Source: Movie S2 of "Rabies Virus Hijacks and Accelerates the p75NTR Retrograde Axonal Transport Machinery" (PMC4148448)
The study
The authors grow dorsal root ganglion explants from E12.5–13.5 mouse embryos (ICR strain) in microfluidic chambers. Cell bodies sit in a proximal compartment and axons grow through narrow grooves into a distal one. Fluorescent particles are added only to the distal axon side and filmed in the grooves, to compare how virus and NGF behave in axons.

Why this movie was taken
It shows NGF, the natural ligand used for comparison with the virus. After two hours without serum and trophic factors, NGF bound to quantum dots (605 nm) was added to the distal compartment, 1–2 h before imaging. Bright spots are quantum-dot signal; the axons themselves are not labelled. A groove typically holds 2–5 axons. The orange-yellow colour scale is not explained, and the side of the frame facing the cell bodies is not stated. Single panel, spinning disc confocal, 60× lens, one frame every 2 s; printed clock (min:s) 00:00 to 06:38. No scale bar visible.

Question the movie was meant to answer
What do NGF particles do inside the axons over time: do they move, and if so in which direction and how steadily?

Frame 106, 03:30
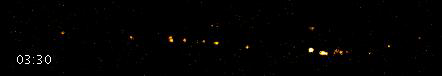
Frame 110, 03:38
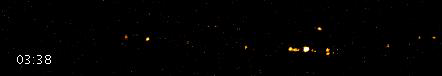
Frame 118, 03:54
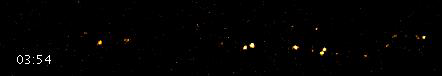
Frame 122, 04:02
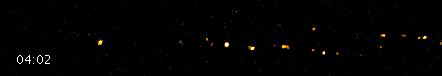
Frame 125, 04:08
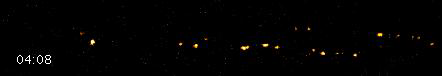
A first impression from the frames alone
The successive NGF jams may be one cohort of carriers travelling together, rather than separate local blockages. The crowded patch of NGF seems to move along the groove in sequence. By eye, it lies about three quarters of the way from the presumed proximal end at 03:24, near 70% at 03:36, near 57-61% at 03:46 and 49-59% at 04:16. It then lies near 43-47% at 04:24, 40% at 04:30 and 30% at 04:42. The crowd crosses close to 45% of the groove in about 80 s, much slower than a single run that covers a quarter in 16 s, and NGF is sparser before it. My notes treated these as repeated jams at fixed places. A pulse of endosomes released together from the axon tips and staying bunched through shared pauses would look the same from place to place. Such a pulse would mean NGF reaches the soma in packets rather than as a steady stream. Membership exchanges at each stop, so this is an inference from crowd position, not from tracked carriers.

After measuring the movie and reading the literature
NGF crowd is mostly one travelling group
In one episode of one movie, about five NGF carriers crossed the filmed stretch of axons loosely together, so the "repeated jams" are largely the same carriers passing parked ones, but chance can produce such a bunch and nothing shows that they left the axon tips together.

The tests that a pulse of NGF would need came out negative or cannot be run. Entry at the axon tips is outside the frame. Crossing times show no excess clustering: by eye, at most 5 of 18 carriers pass x=300 within 12 frames (p=0.19) and 4 of 15 pass x=350 (p=0.43); with automatic tracks, none of nine lines is clustered (p=0.37-1.0). Simulated independent carriers with steady supply make an equally persistent group of five in 8-9% of runs at the fitted settings, 1-25% over a range of settings. Neither of two other movies shows clustered crossings (0 of 6 lines in the second NGF movie, 0 of 5 in the virus movie).

What is there is still a real travelling group, seen once. In a kymograph of the lower axon path a diagonal band begins at x~365-390 px at frames 93-95, thickens near x~305-335, passes x~245 at frames 113-123 and reaches x~120-140 by frames 133-145. Mobile signal doubles while it is in view and then falls; the background is constant. Three leaders depart x~305 at frames 109-112 and gather near x~245, two followers cross x~245 around frames 128-131, and a bright member carries on to x~140 and parks near x~120. The reader's refutation, mostly different carriers at each stop, is therefore not met, with the caution that identities blur beside residents parked at x~313, 324 and 245, and that the linker confirms only three of the five crossings at x=300.

One member sat at x~365 for about 40 s before leaving to join carriers arriving from x~390. The group was at least partly assembled en route, which counts against a single release at the tips. Members also run in offset lanes, and a groove holds 2-5 axons. The crowd's 3 px/s, against 4 px/s within runs, is ordinary stop-and-go progress.

One measurement does not fit plain chance: tracked cohort members are brighter than other carriers at four of five lines (p=0.003-0.041), but not at x=205 (p=0.77), and the lines reuse the same three or so carriers. More quantum dots per endosome would explain it; that is untested.

The source paper reports stop-and-go single-particle motion and prints an NGF kymograph with near-parallel tracks, without discussing grouping. The nearest opened study (PMC4735336) counts NGF vesicle flux in similar chambers, not convoys. Conclusion: one loose group of about five carriers, most simply independent carriers that happened to bunch.

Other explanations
(1) Pulse of endosomes released together at the tips, about 8%. For: brighter carriers within ~10 frames. Against: one member was parked mid-field for ~40 s beforehand; no excess clustering of entries; tips are outside the frame. (2) Coordinated release from an upstream pause site or queueing, about 15%. For: departures from x~365 and arrival from x~390 nearly coincide (f93-95), and members pause near 325, 305 and 245. Against: n=1 coincidence, offset lanes, no sign of one carrier waiting for another. (3) Separate local jams at fixed places as the whole story, about 7%. For: fixed residents are real and identities blur beside them. Against: the band moves continuously between sites. (4) Display scaling, focus or repeated frames: not supported (background constant, no duplicate frames).

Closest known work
Nearest opened: PMC4735336 (passages), NGF vesicles in DRG axons in microfluidic chambers: flux counted, variable NGF copy number per vesicle, retrograde flux 'quite constantly for hours' in one scheme; same system, no grouping analysis in the passages read. PMC4148448 (source): same movie, stop-and-go motion, no grouping. PMC5427517 (passages): presynaptic activity sets the average retrograde endosome flux; not travelling cohorts. PMC9008462 (passages): QD-BDNF runs interspersed with pauses plus stationary dots in DRG microchannels; not grouped. PMC7873188 (search abstract only): vesicles pause at microtubule ends. What is left as new is only the description of one five-carrier group staying loosely together, which is not statistically distinguishable from chance.

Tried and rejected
The sheared-kymograph flux detector found 0 events at x=340 despite obvious crossings and was replaced by linked tracks. The linker fragments tracks and swaps identities where movers pass residents, and recovers only 3 of the 5 by-eye cohort crossings at x=300, so its negative result is also limited. By-eye crossings were unblinded and uncertain by a few events. The signal centroid is diluted by residents. Micrometre speeds were not derived (no scale bar). Simulation pause settings were assumed, so 12 settings were run (1-25%). Bursty entry at tips could not be tested here: Movie S4 is a different culture view and was not opened; two-colour pulse-chase would be needed.

